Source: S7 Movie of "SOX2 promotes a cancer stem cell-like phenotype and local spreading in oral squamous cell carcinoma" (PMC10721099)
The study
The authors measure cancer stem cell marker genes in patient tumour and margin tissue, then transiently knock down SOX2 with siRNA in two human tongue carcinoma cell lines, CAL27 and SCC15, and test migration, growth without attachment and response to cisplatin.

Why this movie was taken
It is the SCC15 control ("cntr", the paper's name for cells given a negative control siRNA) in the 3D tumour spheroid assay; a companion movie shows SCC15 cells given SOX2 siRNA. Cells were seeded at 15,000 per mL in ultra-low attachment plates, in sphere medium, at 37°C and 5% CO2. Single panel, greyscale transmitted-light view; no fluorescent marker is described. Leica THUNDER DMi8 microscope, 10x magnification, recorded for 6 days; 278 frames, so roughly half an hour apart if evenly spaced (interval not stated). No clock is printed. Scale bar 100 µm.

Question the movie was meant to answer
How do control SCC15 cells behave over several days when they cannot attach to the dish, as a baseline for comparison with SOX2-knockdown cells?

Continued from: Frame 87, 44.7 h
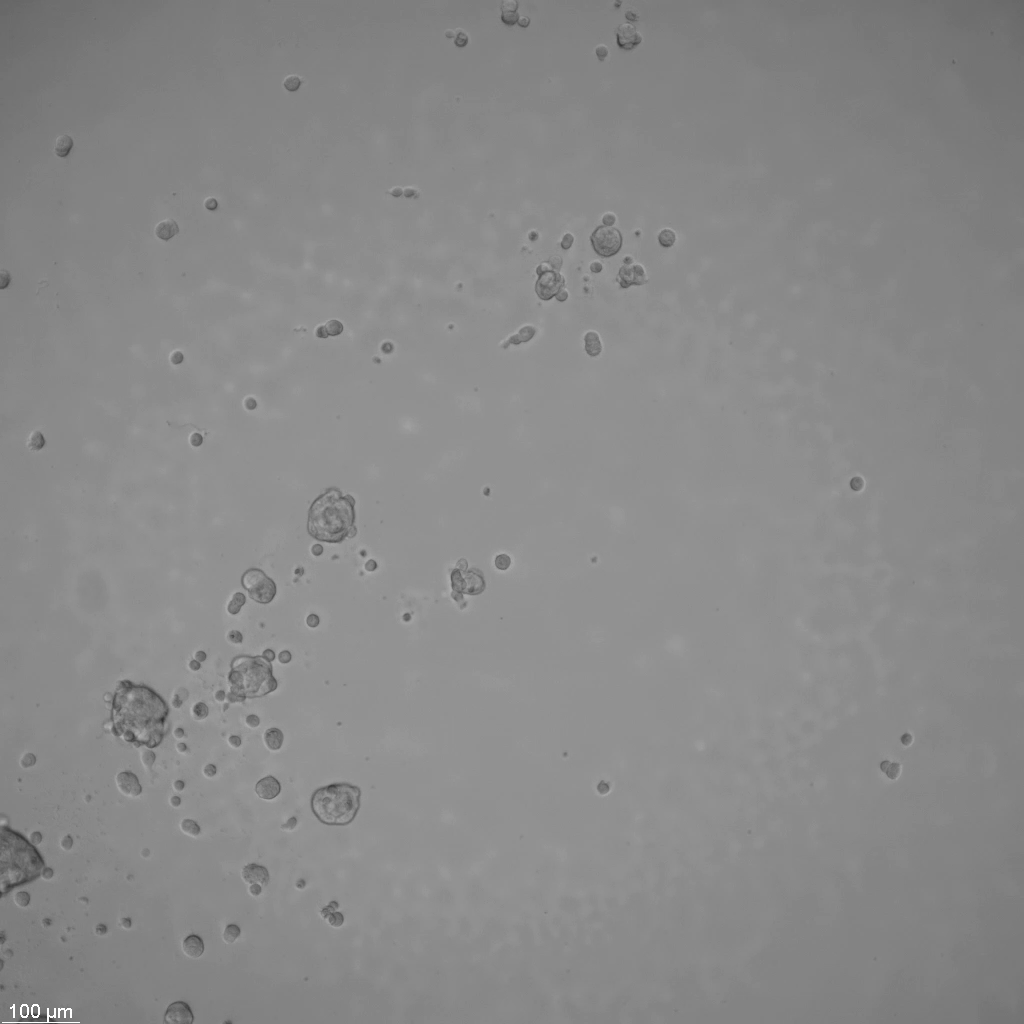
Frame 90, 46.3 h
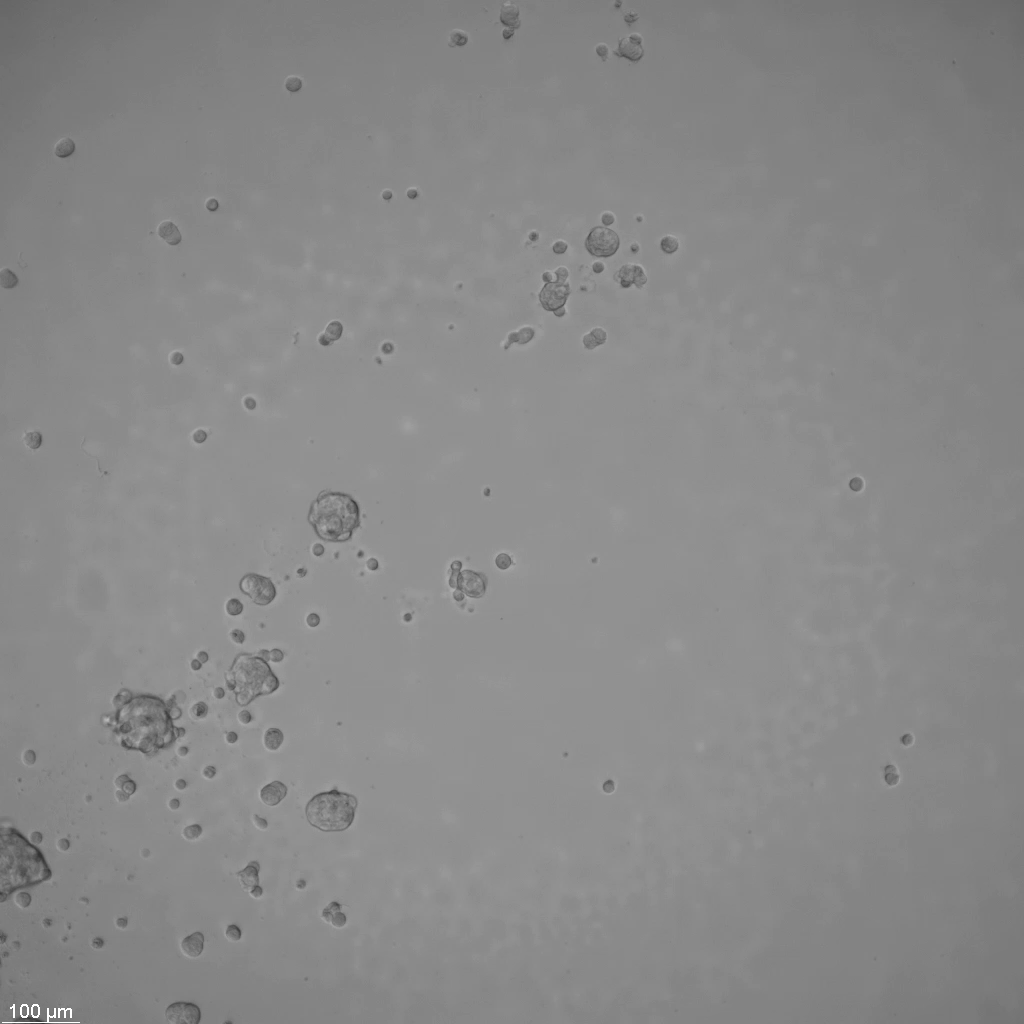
SCC15 cells continue to trade between spheroids and the free pool, and the isolated division is complete. The two irregular daughters moved about 30 µm apart by 45.2 h, and by 46.3 h they are two smooth, round, similar-sized cells. Their rounding up after a brief phase of blebbing fits the end of cytokinesis and argues against apoptotic fragments. They separated instead of staying joined, so cell-cell adhesion after division does not always hold sisters together.

The mid-sized spheroid near the second largest drew its newly joined cluster in from separate lobes to broad corners, and two single cells now form a short chain on its surface. Its pointed outline suggests that cortical tension has not yet rounded the merged tissue.

The second largest gained a fuller fringe of round bodies as it drifted and took up or covered a teardrop-shaped body below it, so part of the fringe may be captured cells. The oval body beneath it broke up into a tight cluster of round bodies, either loosening or dying. There is no clear net growth in the spheroids over this hour and a half.

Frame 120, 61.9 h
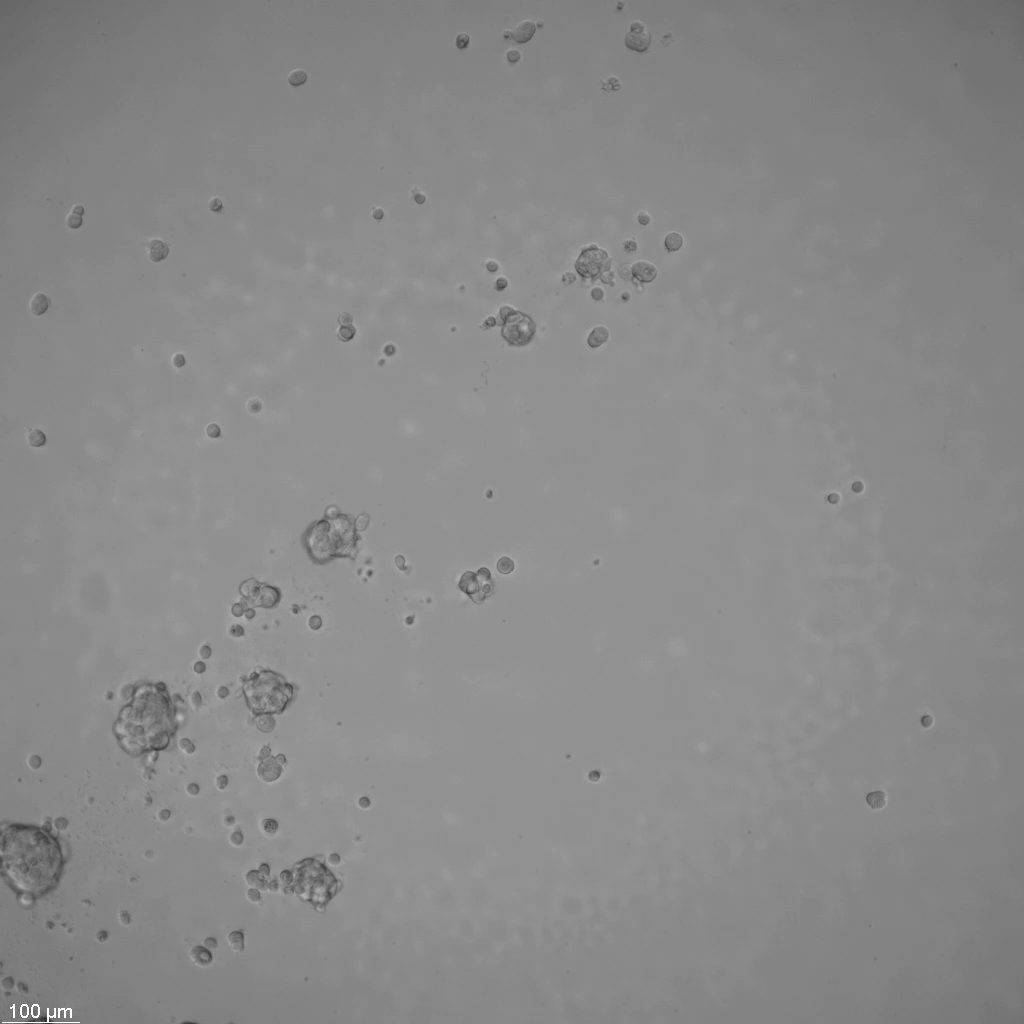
SCC15 cells grow and divide without a substrate, as a second isolated cell shows most clearly. It stayed a single round body, enlarging from about 15 to 18 µm since the first hours, which is close to a doubling of volume. It elongated at 48.3 h, was a doublet at 49.4 h and had separated by 50.9 h, with no other cell arriving. The daughters lie about 35 µm apart, each roughly 14 µm, close to what halving the volume predicts; one is briefly pointed.

Spheroids still cycle between fusion and loosening. The pointed spheroid from the recent merger was round by 48.9 h, so cohesion completed that fusion, but it is lumpy again. The small lobed spheroid in the distant group joined its teardrop-shaped neighbour around 55.6 h, looked ragged at 56.7 h and was round by 61.9 h. The large spheroid that stayed smoothest until 54.1 h met a small cluster around 56.7 h, then became blackberry-like by 61.9 h. Surface cells may be rounding, blebbing or dying.

The largest is about 95 µm tall. All five well-resolved spheroids are now roughly 7–20% wider than at one day. Slow growth probably contributes, although capture, swelling and looser packing also enlarge them.

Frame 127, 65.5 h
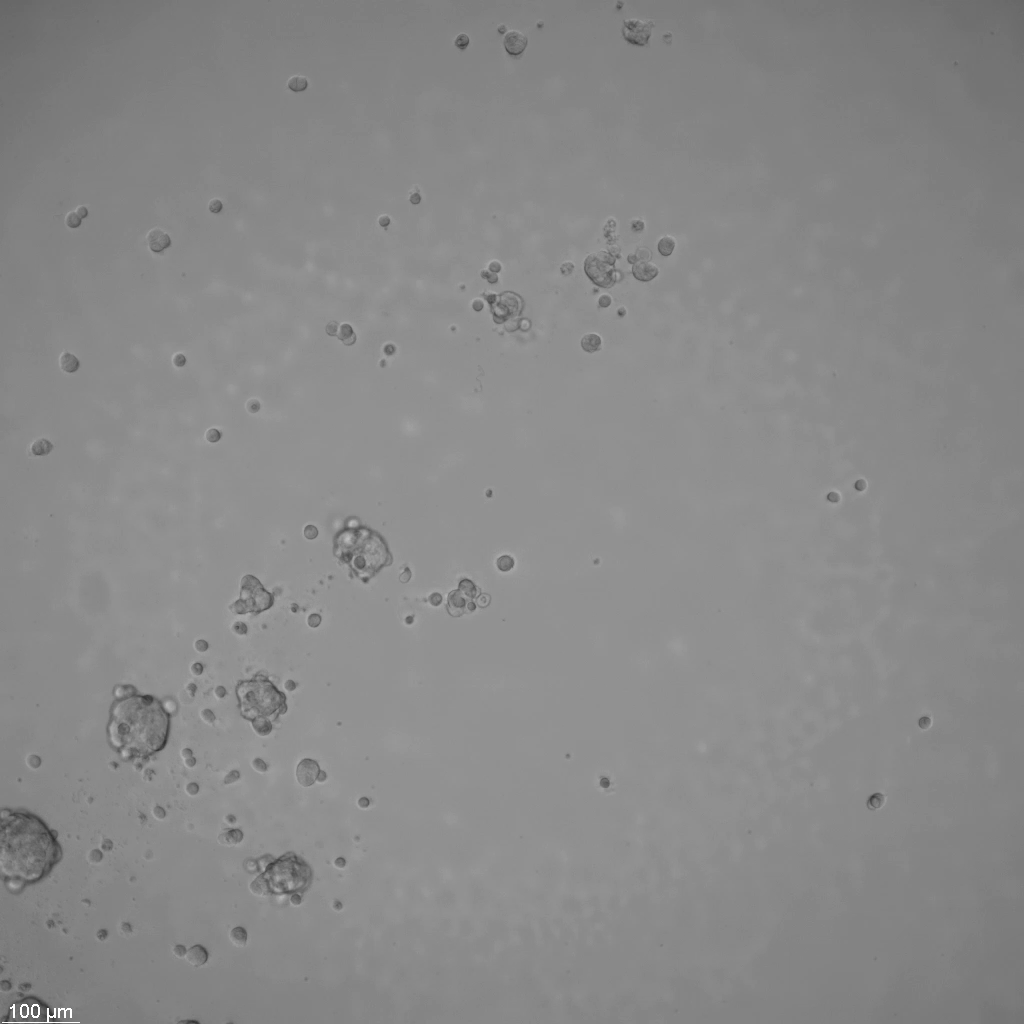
SCC15 spheroids mostly tighten over these hours, and one captures a whole group of cells. The lowest spheroid met the loose round cells beside it between 61.9 and 63.4 h. By 65.0 h most had blended into one body, with a few lobes left on that side, so cohesion still integrates material within about three hours. The second largest drew its bulging outer cells into a smoother, rounder core, probably through cortical tension and cell-cell adhesion. Round cells and pale blebs still dot its edge, so some looser cells may be excluded rather than absorbed.

Shedding continues too: a round cell attached to the uppermost large spheroid at 64.5 h had separated by 65.0 h and moved farther away by 65.5 h, while that spheroid rounded up.

In the distant group, the spheroid that was round at 61.9 h became ragged, with pale, thin-walled bodies, perhaps swollen or dying cells. The two daughters of the isolated division stay apart and round. The lowest spheroid's gain here is plainly from capture, so spheroid size alone cannot be read as growth.

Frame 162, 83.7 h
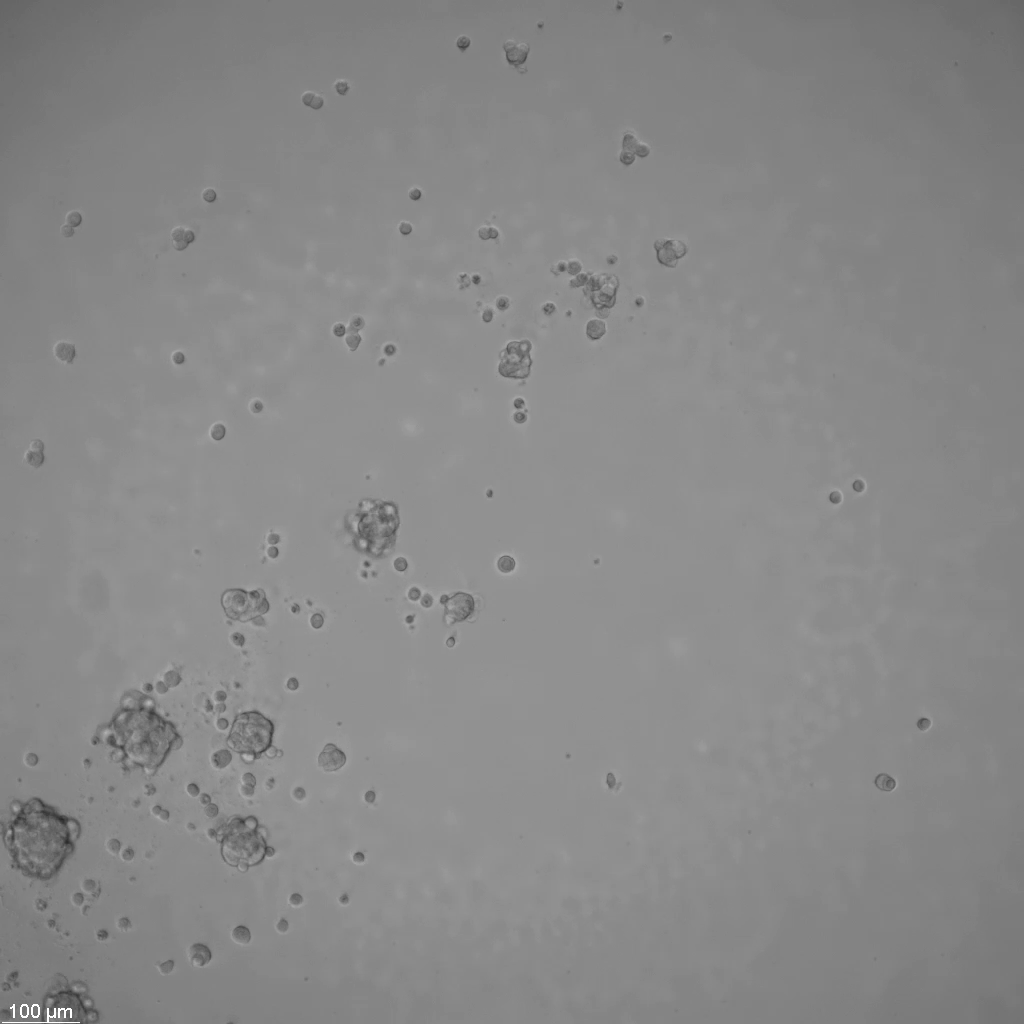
SCC15 spheroids keep their joined cores while their outer cells alternate between flattening into the surface and rounding out of it. The second largest stayed fairly smooth until about 77.5 h, then became lumpy with a fuller fringe by 83.7 h. The uppermost large one smoothed at 68.6–71.7 h and was knobbly again from 74.9 h. Their mid-sized neighbour went the other way, from bulging to polygonal and compact. Because nearby spheroids are out of step, local changes in tension and adhesion are likelier than one shared trigger; mitotic rounding or death could contribute.

The ragged spheroid in the distant group tightened by 71.7 h before turning lumpy again, which weakens my suggestion that it was dying. Elsewhere, a small smooth cluster absorbed its attached cell by about 71.7 h.

The isolated daughters are still just two cells, so no second round of division followed in over 30 hours. The largest spheroid, now in full view, is roughly 90–100 µm across including its surface cells, modestly larger than on the first day. In the distant group, cells and clusters together cover about 1.6 times the area they did at one day. Part of that is loosening, but it suggests slow growth beyond simple regrouping.

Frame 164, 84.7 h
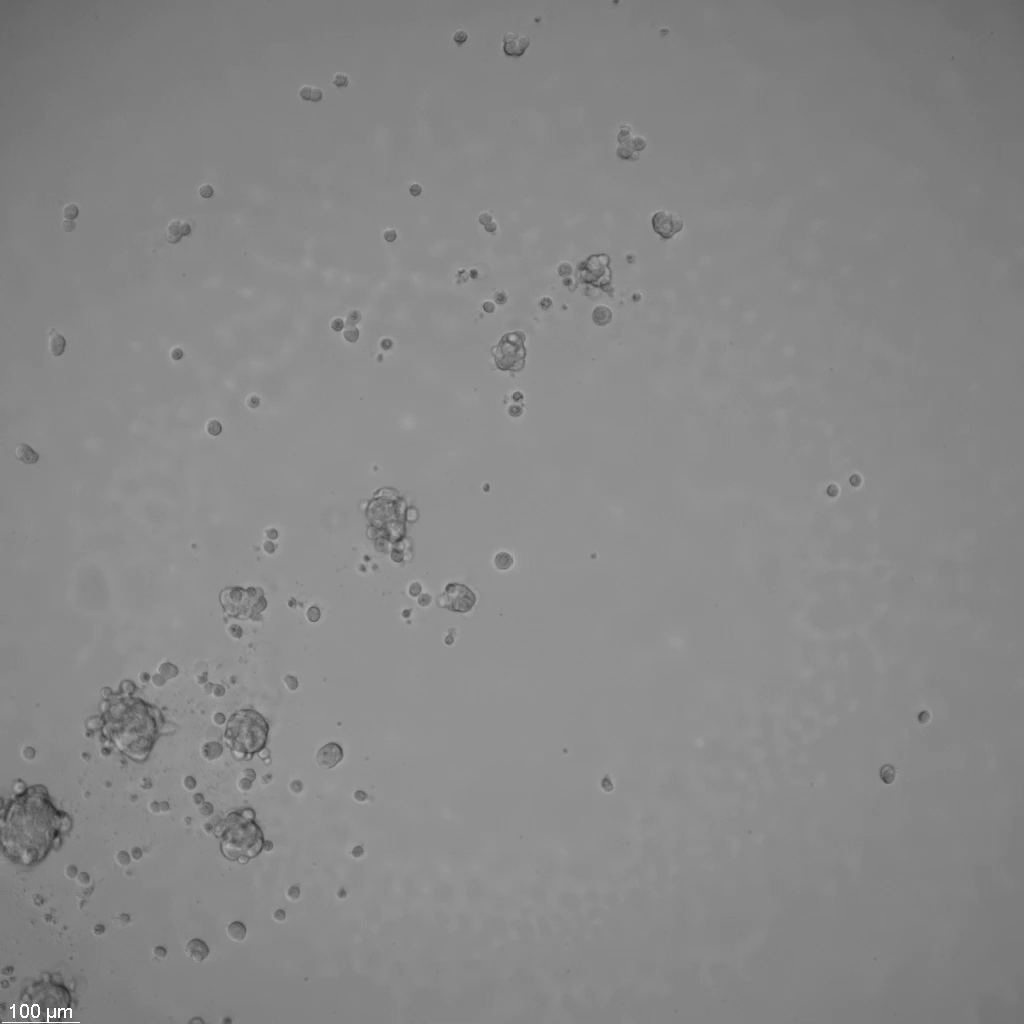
SCC15 clusters are still pulling their cells together at some sites and letting them round out at others, sometimes within half an hour. A small three-lobed cluster beside the mid-sized spheroids kept its lobes at 84.2 h but was a nearly smooth oval by 84.7 h. Such speed fits tightening of existing contacts by cortical tension, although rotation could hide lobes. The polygonal mid-sized neighbour also became rounder.

The uppermost large spheroid lengthened and drifted toward a free cell that hardly moved. The two were still apart at 84.2 h; by 84.7 h a cell of matching size sat at the spheroid's lower end, probably this one. This again suggests capture by passive encounter, with integration not yet shown.

The second largest kept its core while its outer cells stood out more distinctly, and a pale, pointed projection appeared on one side, perhaps a membrane protrusion or a dying cell's remnant. The isolated pair has not changed, and growth cannot be inferred over one hour.

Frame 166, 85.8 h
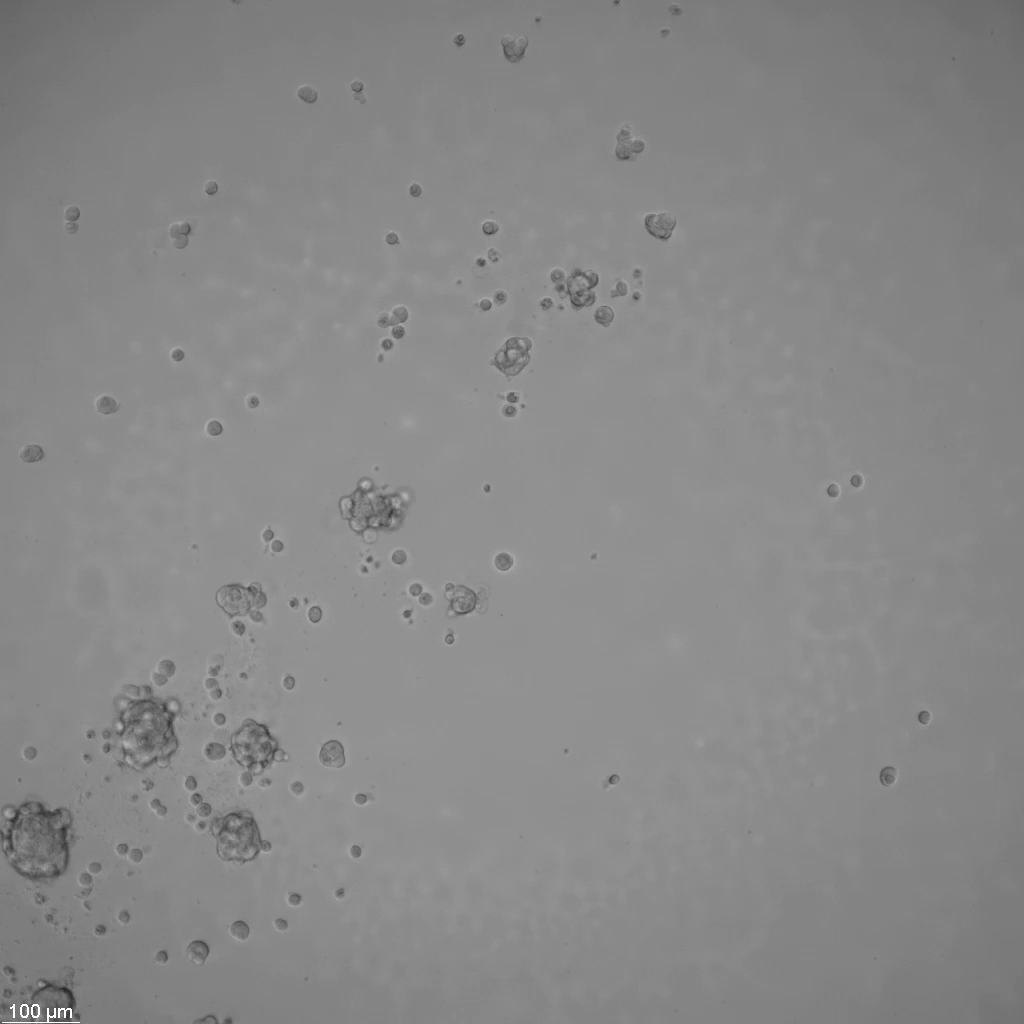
SCC15 spheroids are still switching locally between compact and lobed states, but the capture I inferred at 84.7 h did not hold. The uppermost large spheroid moved away, leaving a round cell free where the supposed captured cell had been, visible by 85.3 h. The two had therefore only touched or overlapped, showing that encounter need not lead to stable adhesion. That spheroid now bulges around most of its edge.

Neighbours changed in opposite directions. The round mid-sized spheroid became knobbly by 85.3 h as it drifted against a small cell group below it, while the one beneath drew in its largest bulges by 85.8 h. This again favours local changes in cortical tension and adhesion, with rotation contributing.

The small smooth cluster below the uppermost large spheroid keeps a compact core of about the same size, with pale, thin-walled bodies on one side that were already there before 84 h. They are probably blebs or swollen, dying cells held at its surface, so such bodies can persist for hours without the core breaking down. The second largest's pointed projection disappeared, so it was transient or turned out of view. The isolated pair is unchanged.

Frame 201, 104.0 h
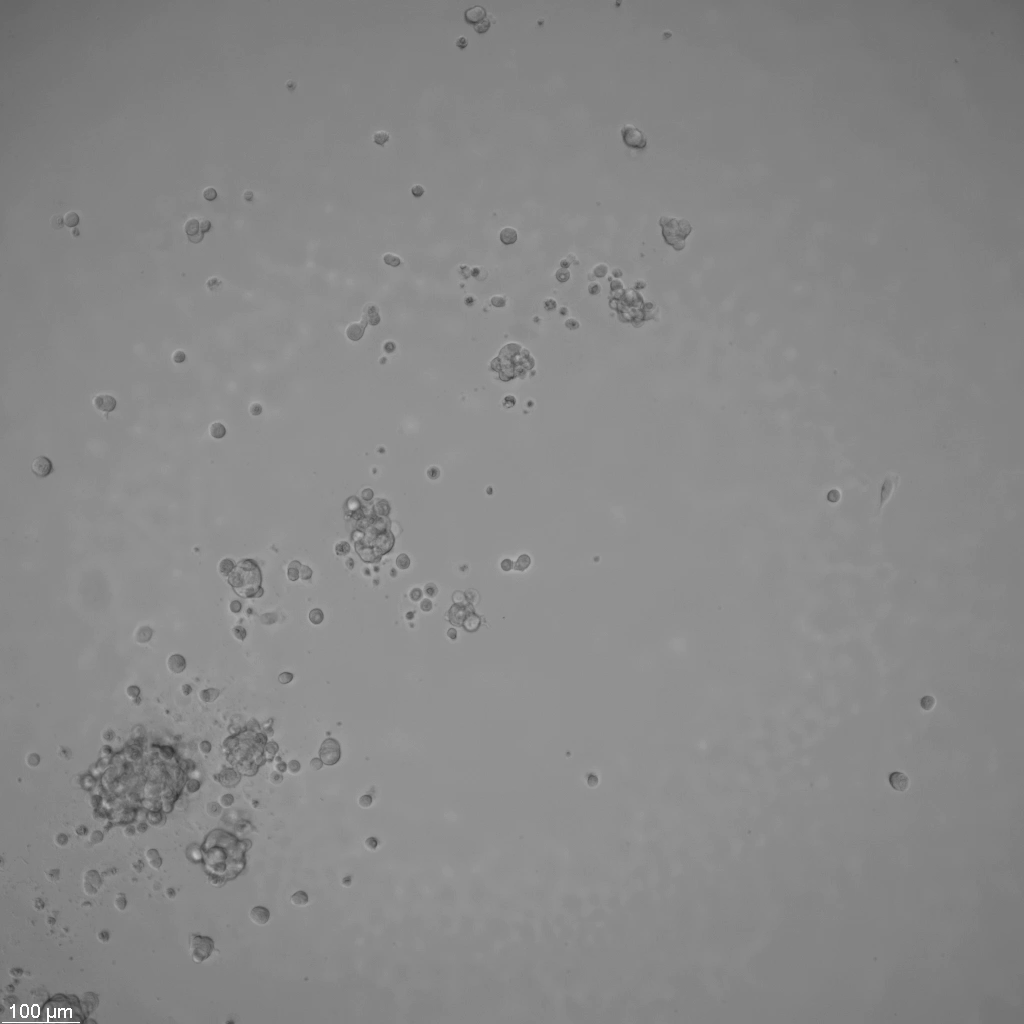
SCC15 cells are still cohesive enough at four days to fuse their two biggest spheroids. The largest and second largest drifted together between 85.8 and 88.9 h, touched by 92.0 h, kept a waist at 94.6 h and formed one oval body by 100.9 h, still rounding at 104.0 h. Its core is roughly 110 µm across, about what adding their volumes predicts, so this enlargement needs no proliferation. A thick fringe of round cells remains, probably because less cohesive or dying cells stay outside. The lower mid-sized spheroid seemed to touch this body at 97.7 h but was apart by 100.9 h, so contact alone is not enough.

One of the two isolated daughter cells, round until 92.0 h, became a tapered cell with a long process by 92.5 h. It then moved away, turned at about 103 h, and is now a pointed spindle about 70 µm from its round sister, twice their earlier spacing. It has probably gripped the dish or deposited matrix and crawled; a few other spindle-like cells lie near the clusters. This qualifies my early view that singles stay unspread and only drift. The sister has stayed round, so cells from the same division can differ.

